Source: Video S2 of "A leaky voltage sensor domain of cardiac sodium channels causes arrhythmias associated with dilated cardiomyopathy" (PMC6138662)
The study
The authors made induced pluripotent stem cells (hiPSCs) from a patient with complex arrhythmias and dilated cardiomyopathy, who is heterozygous for the R219H mutation in the cardiac sodium channel Nav1.5 (gene SCN5A), and from his unaffected father, who lacks the mutation (control, "WT"). Both lines were put through a Wnt-pathway-based cardiac differentiation protocol, and the resulting cells were compared in structure, electrical activity and contractile function.

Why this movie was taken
It is part of the basic check of the cardiac differentiation. It shows a culture from the patient (R219H) line; a companion movie shows the control line. It is a single greyscale panel with black bars at the left and right. No fluorescent marker is mentioned, and it appears to be transmitted light. The day of differentiation, magnification, frame interval and temperature are not stated for this movie; there is no scale bar or clock. The nature of the darker and lighter areas is not stated.

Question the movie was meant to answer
What activity, if any, do the cells of the differentiated R219H culture show without intervention, where in the field, and with what timing?

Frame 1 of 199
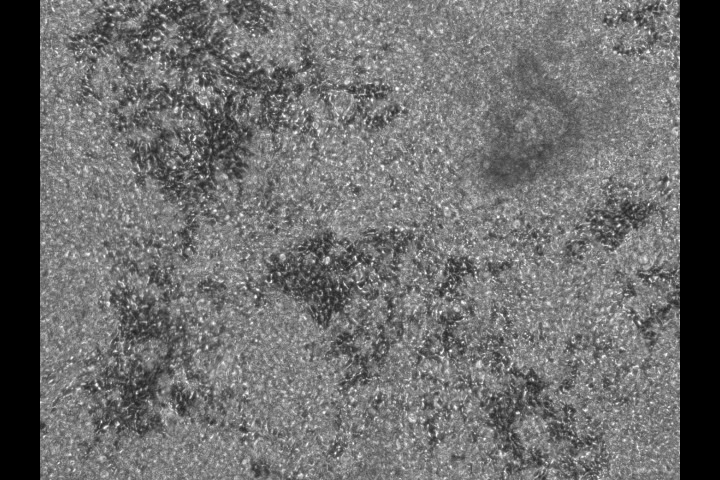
The patient's hiPSCs have been steered through Wnt-based cardiac differentiation and now form a confluent sheet, probably of cardiomyocytes mixed with non-muscle cells. Bright, refractile cells crowd the field without obvious gaps, but the sheet is uneven. Darker, coarser-textured patches, some linked into irregular networks, interrupt a finer-grained lawn; they may be regions of different cell type, thickness or packing, which unlabelled contrast cannot settle. The blurred dark area apart from them probably lies out of the focal plane.

In hiPSC-cardiomyocytes generally, immature pacemaking currents and calcium cycling depolarise the membrane spontaneously. Nav1.5 then drives much of the fast upstroke, calcium enters through L-type channels and triggers further release from the sarcoplasmic reticulum, and myofilaments shorten. Gap junctions pass the excitation on, so coupled cells can beat together and tug passive neighbours. R219H alters a voltage-sensor arginine in Nav1.5, and expression studies linked it to a proton leak through that sensor; the normal allele remains.

The movie asks whether this culture contracts unprompted, where and how regularly. One frame cannot separate rest from mid-contraction, so it establishes only a dense, intact sheet, with neither beating nor cardiac identity yet shown.

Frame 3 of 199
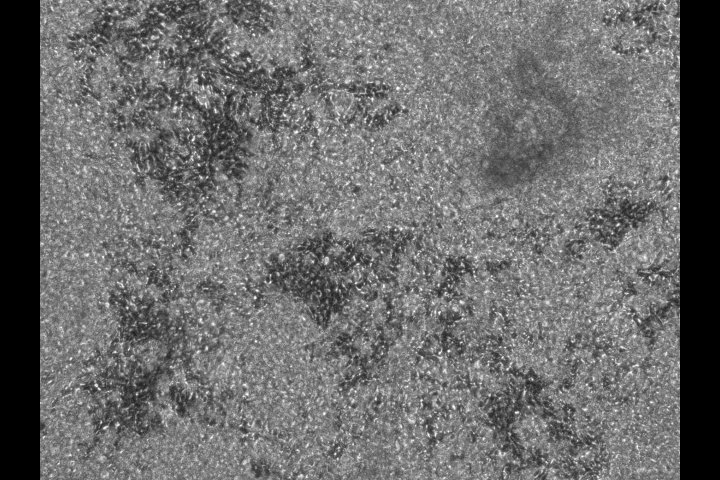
The sheet is contracting, and most of it takes part. Between frames 1 and 3, more than three quarters of the field shifts, by about a tenth of the spacing between neighbouring bright cells on average. The directions differ by place, which rules out drift of the whole culture. Cells between the small dark clusters and the ring-shaped patch are drawn toward the central wedge. Cells around the outlying patch across the wedge from the ring are pulled further into that patch, so the outer patches are as active as the centre. The blurred area moves least.

A coherent, multidirectional pull this quick is best explained by myofilaments shortening in coupled cardiomyocytes after a spontaneous calcium rise, with neighbours carried along through their adhesions. The cells that move need not be the ones contracting, so the source cannot yet be placed in either the dark or the lighter areas. Neighbours keep their order, so cells are not migrating. A return to the starting position, followed by repetition, would show beating.

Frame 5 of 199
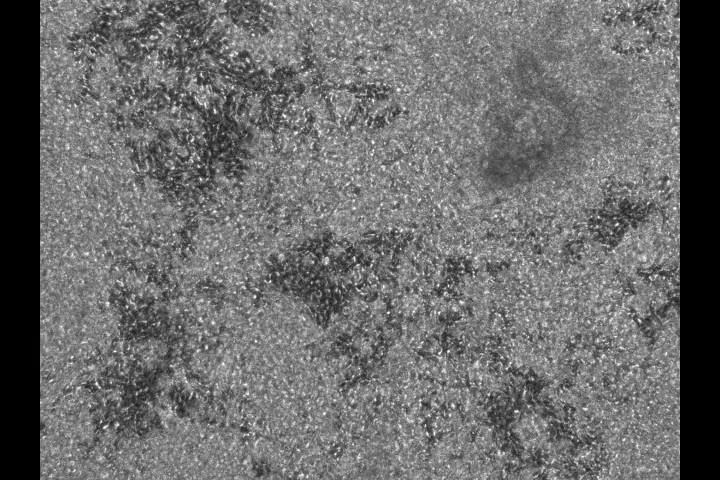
The contraction is now redistributing strain across the sheet rather than simply growing. Between frames 3 and 5, cells along the branch from the large upper patch move toward the central wedge, after shifting slightly the other way earlier. Cells around the outlying patch across the wedge from the ring spring partly back out of it. Both shifts are roughly a tenth to a seventh of the spacing between bright cells. The wedge moves much less, and the blurred area hardly at all.

Opposite movements at the same moment fit regions of a coupled sheet that shorten or yield at slightly different times, each stretching the other. Drift or a focus change would not give such a pattern. The weakly moving wedge could be a balance point between opposing pulls or a stiffer, passive area, so the contracting cells stay unplaced. Full relaxation has not been reached, so rhythm cannot be read yet, and nothing here speaks to an effect of R219H.

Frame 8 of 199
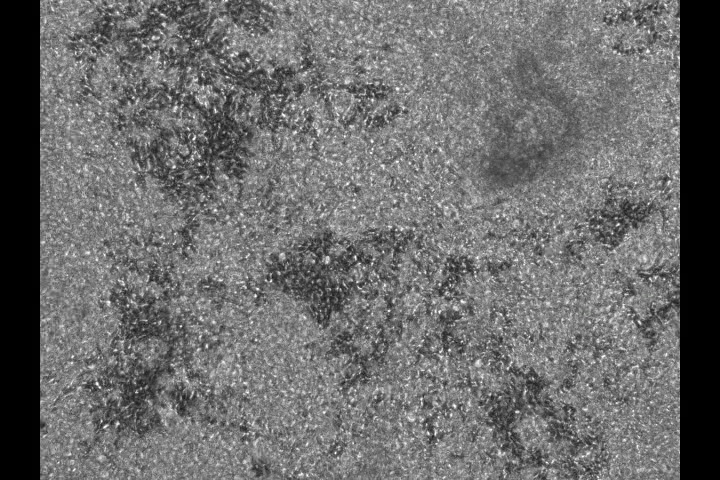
The sheet relaxes, completing a contraction. Between frames 5 and 6, cells around the outlying patch across the wedge from the ring and around the upper patch spring back, while cells near the small dark clusters and the ring are still being drawn toward the wedge. By frames 7 to 8 those cells return as well, and the sheet becomes nearly still. The return is as wide as the pull was: about four fifths of the field moves, on average by a tenth of the spacing between bright cells, and the ring goes with it.

This return stroke fits calcium being cleared, cross-bridges releasing, and adhesions and elastic matrix carrying cells back. The two sides recover about a frame or two apart, so the ring side either shortens longer or is pulled toward the wedge as the other side lets go. The earlier pull is therefore a real, reversible contraction. Neither its pacemaker nor its rhythm can be assigned from one twitch.

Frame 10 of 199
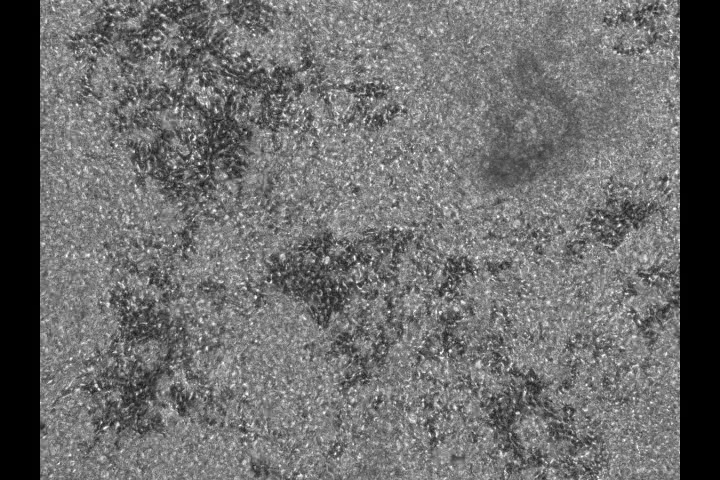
The sheet fires again: after a short rest around frame 8, a second contraction starts just after frame 9 and is well developed by frame 10. It begins about eight frames after the one already starting at frame 1. Cells around the outlying patch across the wedge from the ring are pulled into it by about a fifth of the spacing between bright cells, the strongest shift in the field. At the same time cells converge on the ring, on the upper patch and beside the outlying patch on the ring's side. The wedge and the blurred area hardly move.

Repetition after a full return, without stimulation, shows spontaneous beating, best explained by coupled cardiomyocytes. Pulls starting together at several places suggest excitation reaches separate groups of contracting cells within about one frame, faster than this recording can follow. The central wedge is not a focus of the early pull. Without the frame interval no rate follows, and one cycle cannot be tied to R219H.

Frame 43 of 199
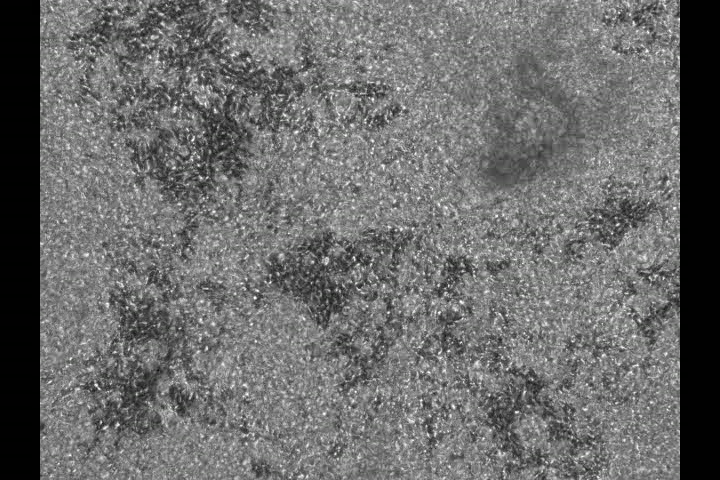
The patient's sheet keeps beating, and its tempo briefly quickens. New contractions start near frames 18, 26, 33 and 41, so cycles of about eight and a half frames shorten to about seven. The contraction at frame 33 begins just as the sheet finishes relaxing, with almost no rest between beats. Between frames 34 and 43 cells around the outlying patch, the small clusters and the ring go through that contraction, rest near frame 40, and contract again by frame 43. At frame 40 the cells are back at essentially the positions of frame 8, so the wedge, ring and other patches show no contracture or migration.

Each cycle fits a calcium rise, myofilament shortening, calcium removal and elastic recoil. An earlier beat probably means a faster spontaneous depolarisation or a competing pacemaker site in the sheet. Frames skipped in the recording could also shorten a cycle, so the quickening is less certain than the beating. The early beat uses the same places of pull as the others, which gives no sign of a new origin.

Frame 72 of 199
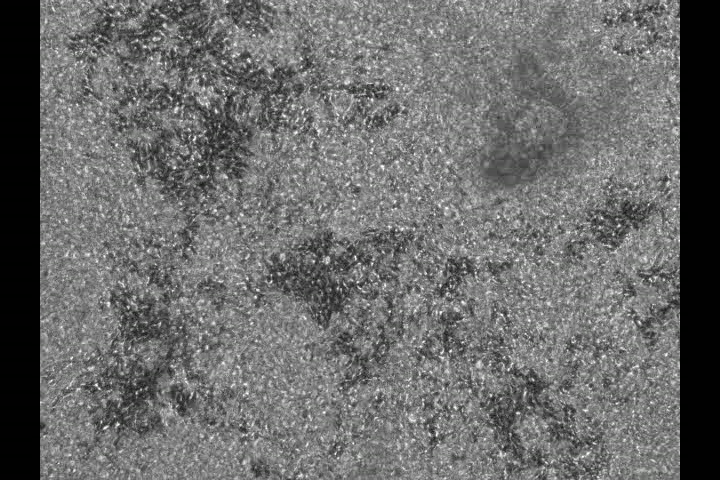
The patient's sheet beats about every seven to eight and a half frames through this stretch and leaves no lasting deformation. Contractions start near frames 49, 57, 64 and 72, with two shorter cycles of about seven to seven and a half frames before the tempo slows again. Frame 63 is a resting moment. By frame 64 cells around the outlying patch, the ring and the upper patch are pulled inward by up to about a sixth of the spacing between bright cells, and they are back by frames 70 to 71. Frame 72 catches the next contraction starting.

The full return after each twitch fits calcium clearance, cross-bridge release and elastic recoil. The short cycles reach nearly the same size of contraction, so the cells recover well enough between them. A drifting pacemaker rate could explain the changing tempo, as could skipped frames. The wedge, ring and outlying patches keep their outlines, so there is no contracture, tearing or migration. None of this can yet be attributed to R219H.

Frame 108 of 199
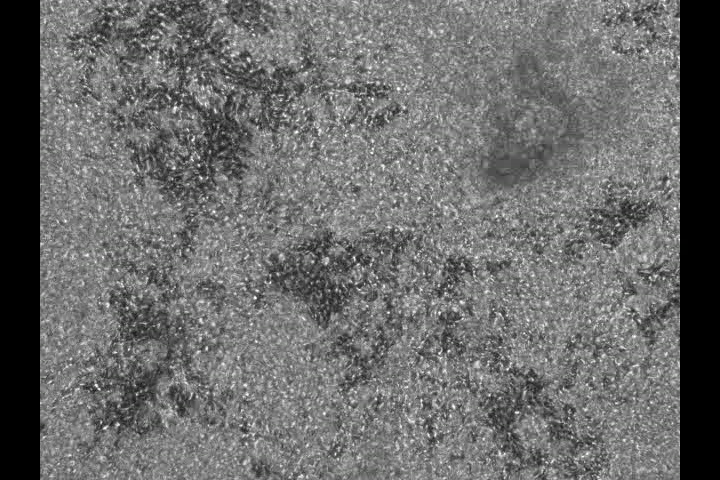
The patient's sheet beats steadily through this stretch, with contractions starting near frames 81, 89, 97 and 106, about eight to nine frames apart. The contraction that began near frame 97 is at its greatest by frame 101, recoils over frames 102 to 104, and is followed by a short rest. Frame 108 is already inside the next contraction. Each twitch is fully reversed, and the wedge, ring and outlying patches keep their outlines, which argues against contracture, detachment or remodelling.

The rise is fast: most of the shift from rest appears within about one frame, whereas recovery takes about two. This suits cardiomyocytes, in which calcium release and cross-bridge engagement generally outpace calcium reuptake and relaxation. The softened texture at frame 101 is a compression refresh and not part of the twitch. The patches begin pulling within about one frame of each other, so no spreading front can be followed. The pacemaker site, conduction speed and any effect of R219H remain unknown.

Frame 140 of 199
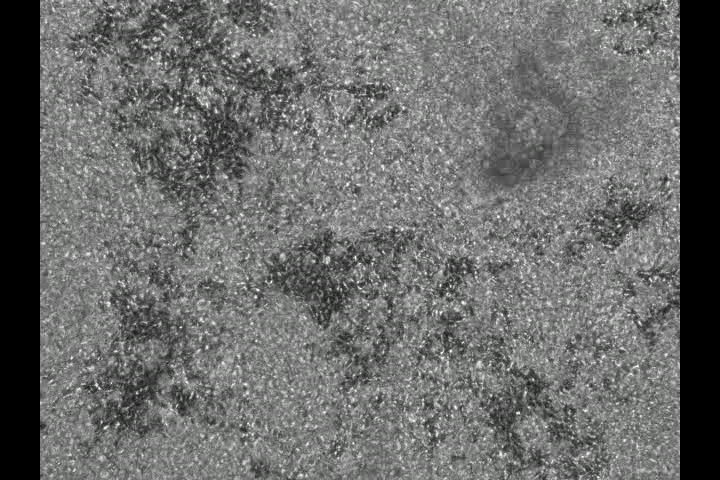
The patient's sheet goes on beating at a steady pace, with contractions starting near frames 114, 123, 132 and 140, about eight to nine frames apart. Frame 131 is a resting moment. By frame 133 cells around the outlying patch across the wedge from the ring have been pulled into it by about a fifth of the spacing between bright cells, while the ring side is drawn partly toward the wedge. The sheet recoils by frames 138 to 139, and frame 140 catches the next contraction starting. The same places pull first in every beat, so the pattern of contracting and yielding areas is a stable property of this sheet.

Full recovery after each twitch requires calcium to be cleared and cross-bridges to release, and adhesions and elastic matrix to restore each cell's position. The wedge, ring and outlying patches keep their outlines and neighbours, without net shortening or damage. The fast rise and slower recovery seen earlier recur here. Pacemaker and conduction stay unresolved, and an even pace says nothing by itself about R219H.

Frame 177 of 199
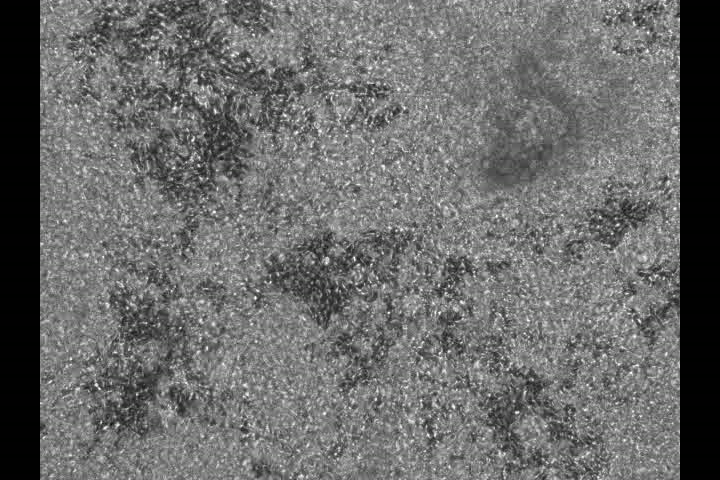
The patient's sheet keeps its steady beat, with contractions starting near frames 149, 157, 166 and 174 to 175, about eight to nine frames apart. Within the latest cycle cells rest at frames 172 to 173, and the contraction has already begun by frame 175. At that point cells are pulled into the outlying patch across the wedge from the ring, the ring, the upper patch and the outlying patch on the ring's side. By frames 176 to 177 the upper patch's cells reverse outward and cells between the ring and the small clusters are drawn toward the wedge.

The breadth of the pull favours a shared contraction of coupled cardiomyocytes, with passive neighbours carried along, over one local focus. The reversal within a single twitch suggests groups of cells that shorten for different lengths of time or with different strength. The streaked texture at frames 176 to 177 comes from a compression refresh, so it adds nothing to this reading. Patches keep their outlines and neighbours, without contracture. The source of excitation and any effect of R219H remain open.

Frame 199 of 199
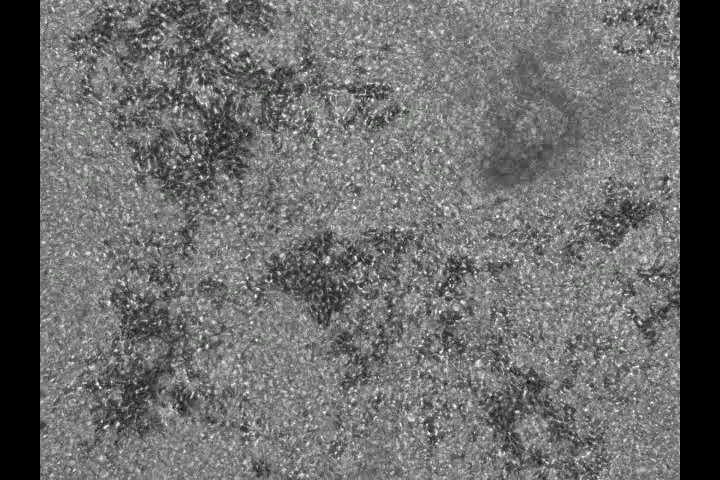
The patient's sheet ends the movie at rest, after finishing two more full beats. The contraction under way at frame 177 is released, and new ones start near frames 183 and 191. The sheet is still at frame 190, contracted by frame 195 and still again at frames 198 to 199, so a whole beat lies between two almost identical resting pictures. The wedge, ring and outlying patches return to their places to within a small fraction of the spacing between bright cells.

Calcium reuptake, cross-bridge release and elastic recoil would leave this result each time, and neither contracture nor weakening of the beat appears. Counting the one starting at frame 1, the sheet has contracted 24 times without stimulation, usually every eight to nine frames.

Spontaneous, rhythmic beating is therefore established for this culture, and contracting cardiomyocytes are its best explanation. Which cells start each beat, how fast excitation spreads and which cells merely follow are not established. Any effect of R219H would need comparison with the father's cells recorded under the same conditions.

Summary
The patient-derived sheet beats spontaneously and rhythmically from frame 1 to 199. It contracts 24 times, on average every 8.3 frames. On average cells shift by about a tenth of the spacing between neighbouring bright cells, and by about a fifth where motion is strongest. Almost the whole field takes part; only the blurred area and the wedge move little. In each beat the first pull appears within about one frame at several places: the outlying patch across the wedge from the ring, the upper patch, the ring, and beside the outlying patch on the ring's side. The directions then rotate, and the side facing away from the ring mostly recovers before the ring side.

The likely engine is known from other hiPSC-cardiomyocytes: calcium and membrane clocks together bring the cells to spontaneous firing (PMC5808345). Sodium and calcium entry, calcium release and myofilament shortening follow. Calcium removal and elastic recoil would restore each cell's place. Recovery is complete: resting frames 8, 40, 139 and 199 almost coincide, without contracture or detachment.

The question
Answered for activity and place, and partly for timing. The differentiated R219H culture shows spontaneous, rhythmic movement best explained by contraction. It involves nearly the whole sheet, with opposite movements in different areas, which drift, focus change or compression would not produce. Each contraction lasts about 5.7 frames, with a rest of about two and a half frames. Cycles are usually 8 to 9 frames. Between frames 26 and 64 four cycles shorten to about 7 to 7.6 frames, and one of these contractions starts with almost no rest before it. No rate follows without the frame interval.

Pacemaker, conduction speed and which cells contract remain unresolved. The father's culture, in the companion movie, also beats spontaneously, so neither electrical normality nor a mutation effect can be judged here.

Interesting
First, the tempo changes although the beat never stops: a run of short cycles is followed, from frame 72, by cycles of about 8.5 frames that vary by only about 3%. That scatter is near the limit of frame timing and similar to healthy hiPSC-cardiomyocyte clusters elsewhere (PMC6773847). A wandering pacemaker rate could explain the short run, but skipped frames could too. The father's culture is not simply steadier: it shows one small extra beat and a delayed next full beat. Confidence is high for beating, low for an arrhythmic meaning. Longer, faster recordings with voltage dye, with and without isoproterenol, in both lines would test it.

Second, strain is uneven. At the start of every beat cells converge on the same places, while the area around the wedge is stretched. Those foci could be stronger muscle clusters, with the wedge passive or weaker. Dark texture is not a reliable guide, since dark areas as a whole do not converge more than chance at that stage. Confidence is high for the pattern and low for cell identity. Troponin and fibroblast-marker staining of the same field would distinguish these.

Third, contraction fills about two thirds of each cycle, and regions relax out of step. Slow calcium signals, known in immature hiPSC-cardiomyocytes (PMC5808345), could explain the length, and uneven coupling or action-potential duration the staggering. Confidence is moderate for the timing and low for the cause; high-speed calcium imaging with motion mapping would test it.

